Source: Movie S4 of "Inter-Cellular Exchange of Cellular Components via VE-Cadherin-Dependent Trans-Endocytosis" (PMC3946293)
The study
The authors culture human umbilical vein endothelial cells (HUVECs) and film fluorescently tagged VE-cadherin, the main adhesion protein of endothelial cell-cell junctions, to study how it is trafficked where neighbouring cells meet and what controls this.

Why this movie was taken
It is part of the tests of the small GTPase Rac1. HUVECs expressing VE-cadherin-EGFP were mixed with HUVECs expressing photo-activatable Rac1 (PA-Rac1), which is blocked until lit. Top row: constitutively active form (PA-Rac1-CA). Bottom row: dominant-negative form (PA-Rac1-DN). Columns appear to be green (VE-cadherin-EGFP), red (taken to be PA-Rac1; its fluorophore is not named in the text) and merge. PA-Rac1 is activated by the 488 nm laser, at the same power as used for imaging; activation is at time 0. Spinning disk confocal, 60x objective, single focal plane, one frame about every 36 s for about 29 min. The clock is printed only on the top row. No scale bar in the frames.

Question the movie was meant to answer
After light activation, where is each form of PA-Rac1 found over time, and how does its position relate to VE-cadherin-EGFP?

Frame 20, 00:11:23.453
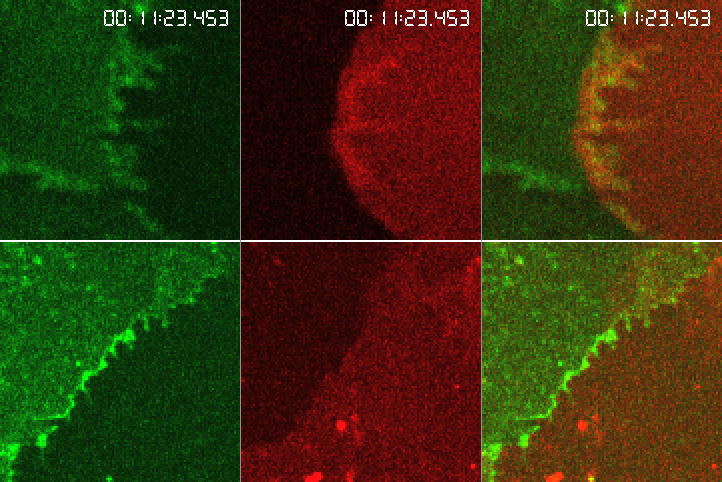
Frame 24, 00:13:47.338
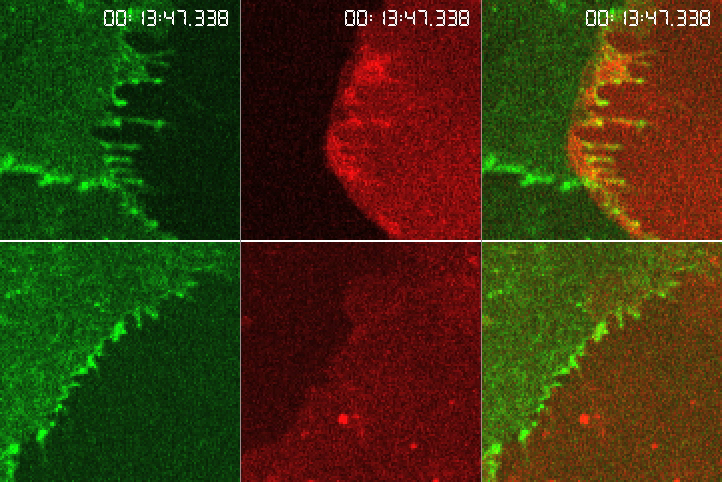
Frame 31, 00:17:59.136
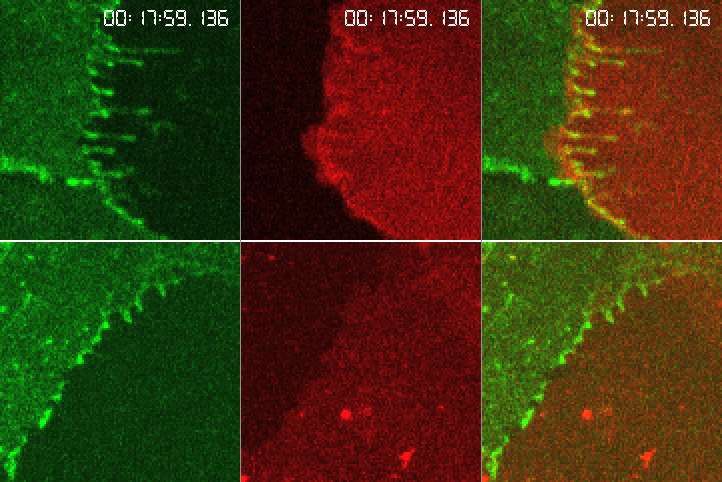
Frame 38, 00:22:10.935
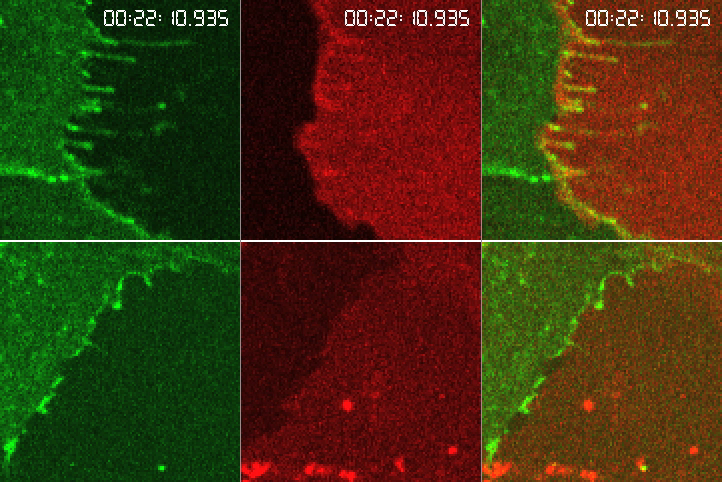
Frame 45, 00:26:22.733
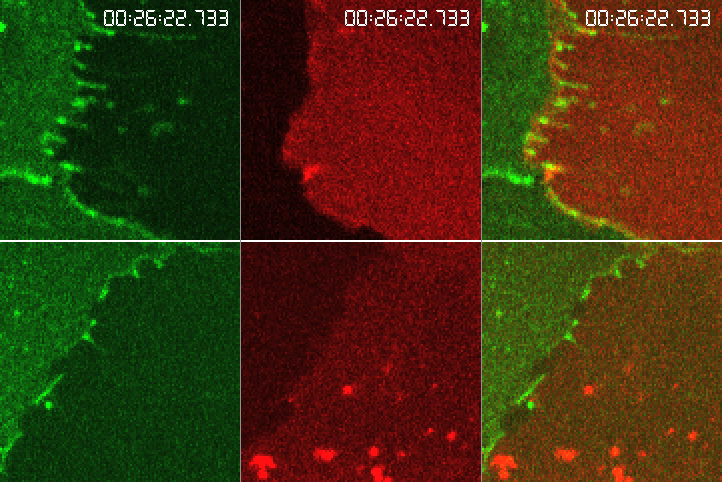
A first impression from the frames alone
A PA-Rac1-CA focus marks the tip while it separates and disappears before the tether is lost. Frames: the enrichment at this one tip runs from about 14.4 to 18 min and is gone by about 18.6 min, whereas the thread behind the tip persists longer and the released punctum carries no visible enrichment. Known from other work: Rac activity must fall for macropinocytic cups to close. Inference: even a mutant locked in the active form leaves the site, so its departure would reflect loss of a membrane anchor, effector or lipid rather than GTP hydrolysis. If so, the site itself, and not only nucleotide state, controls where active Rac1 sits during bud formation. Only one event is clear, and thicker cytoplasm around the finger could mimic the focus.

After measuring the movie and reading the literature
Active Rac1 spot fades before bud thread breaks
In one of two buds that could be followed as they were pulled from one blood-vessel cell into its neighbour, a bright spot of light-activated Rac1 sat at the bud tip and mostly faded while the bud was still tethered; the other bud showed no such spot, and the cause is untested.

The decisive tests cannot be run here: there is no volume marker, no 3D stack, no effector-dead mutant, and only one movie carries Rac1. The available repeat test came out against a rule: the focus appears in 1 of 2 buds followed to release, and not at a third small punctum.

The movie shows VE-cadherin fingers from one endothelial cell drawn into a neighbour carrying light-activated Rac1. At one finger, Rac1 first lines the outer length and then is confined to the tip. The tip is 1.5-1.6 times deep cytoplasm in frames 25-31, against about 1.15 for equally searched controls, and falls to 1.24 at frame 32. The step, 0.32, exceeds all 386 control positions, whose maximum is 0.12. Bleed-through, general dimming and defocus do not explain it. The green thread thins three frames later, at frame 35, and reaches background around frame 42. The order is therefore real for this bud.

The claim needs narrowing. Onset is hidden by refocusing at frame 22. Loss is incomplete: averages keep a weak excess of about 1.17 until frame 42, and frame 34 briefly rebounds to 1.40. Fixed discs on the green maximum read as low as 1.08 within the focus period. Bud 2 has no focus before release, though its tip is dim and its track approximate.

I tested whether this is just a contact-wide fade. Bright Rac1 does shrink elsewhere over nearby minutes, but the apparent synchrony is mostly shared trend: correlation with the upper patch falls from 0.82 to 0.36 after detrending, and the finger base rises slightly while the tip falls. So the drop is local and abrupt, which counts against my first reading.

Cause is untested. The most likely account, about 45%, is a transient Rac1-rich lining or fold whose last remnant disappears without being required for release. Thickness remains at 30%: a sheet-like structure separates from the tip just beforehand, and the dominant-negative cell is too poor a match to exclude it. Regulated departure tied to release is about 20%.

Loss of a lipid, effector or membrane anchor is an inference that nothing here supports over a change of shape. PA-Rac1 carries Q61L yet is reversibly switched off in darkness.

The source paper reports accumulation and shows 0, 10 and 15 min, before the loss; Fig S6 concerns only an inhibitor. Rac1 at forming endocytic cups is familiar. What is left as new is the order of events at one bud.

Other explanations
1) Thickness or geometry, about 30%: a thicker cytoplasmic sleeve or fold enters the single plane, then flattens. For: no volume marker; a faint VE-cadherin sheet parts from the tip in frames 26-30, just before the drop. Against: tip green does not fall; a DN cell gives finger/off-finger 1.01-1.03 in frames 11-30 versus CA 1.10-1.16, but it is a different cell with shorter fingers, it reads 1.06-1.09 in frames 1-10, and 1.16-1.18 in frames 31-40, so it does not exclude this.
2) Regulated local departure of active Rac1 linked to bud release (first reader), about 20%. For: abrupt local step far outside controls, ordered before thinning, finger base unchanged. Against: 1 of 2 buds, residual excess until tether loss, frame-34 rebound.
3) Optical or switching causes, about 5%: bleed-through and a focus jump at frame 32 are excluded. Reversible re-caging between exposures (reversibility: PMC8203412) affects what may be inferred from Q61L but would not by itself give a local drop.

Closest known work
Nearest: PMC3946293 (opened; text, Fig 6, Fig S6): same cells and movie, reports accumulation and co-localisation; left as new is only the fading at one tip and its order before tether loss. PMC8203412 (opened passages): persistent PA-Rac1 stalls macropinocytic cups and light-off lets some close; same ordering idea, but loss of activity is imposed by light, in macrophages, and localisation at a bud is not the readout. PMC8042924 (opened passages): PA-Rac1 is Q61L and makes dorsal sheets; no junction buds. PMC8236918 (opened passages): Rac1 recruitment to macropinocytic structures and transient CYRI-A; not cadherin buds. PMC5738342 (opened passages): intermittent endothelial junction lamellipodia needing polarised Rac activity; no bud release. PMC3055898 (abstract only): Rac1 activity suppressed on epithelial adhesion.

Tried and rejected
Bleed-through (rejected). Focus or global intensity change at the step (rejected). Complete loss at 18.6 min (rejected). Single contact-wide decline as the full explanation, my own earlier reading (weakened: correlation mostly shared trend). Repeat at bud 2 and punctum 3 (not found). LifeAct in S2 as surrogate (inconclusive: tip/ring 0.79-1.37, scattered, and the right-bud track jumps). DN row as volume control (only partly usable). Missing and not runnable: ratio to an inert volume marker, 3D stack, effector-dead mutant, actin/PIP3 reporters, many buds. Long top thread not measured because the clock overlaps it.

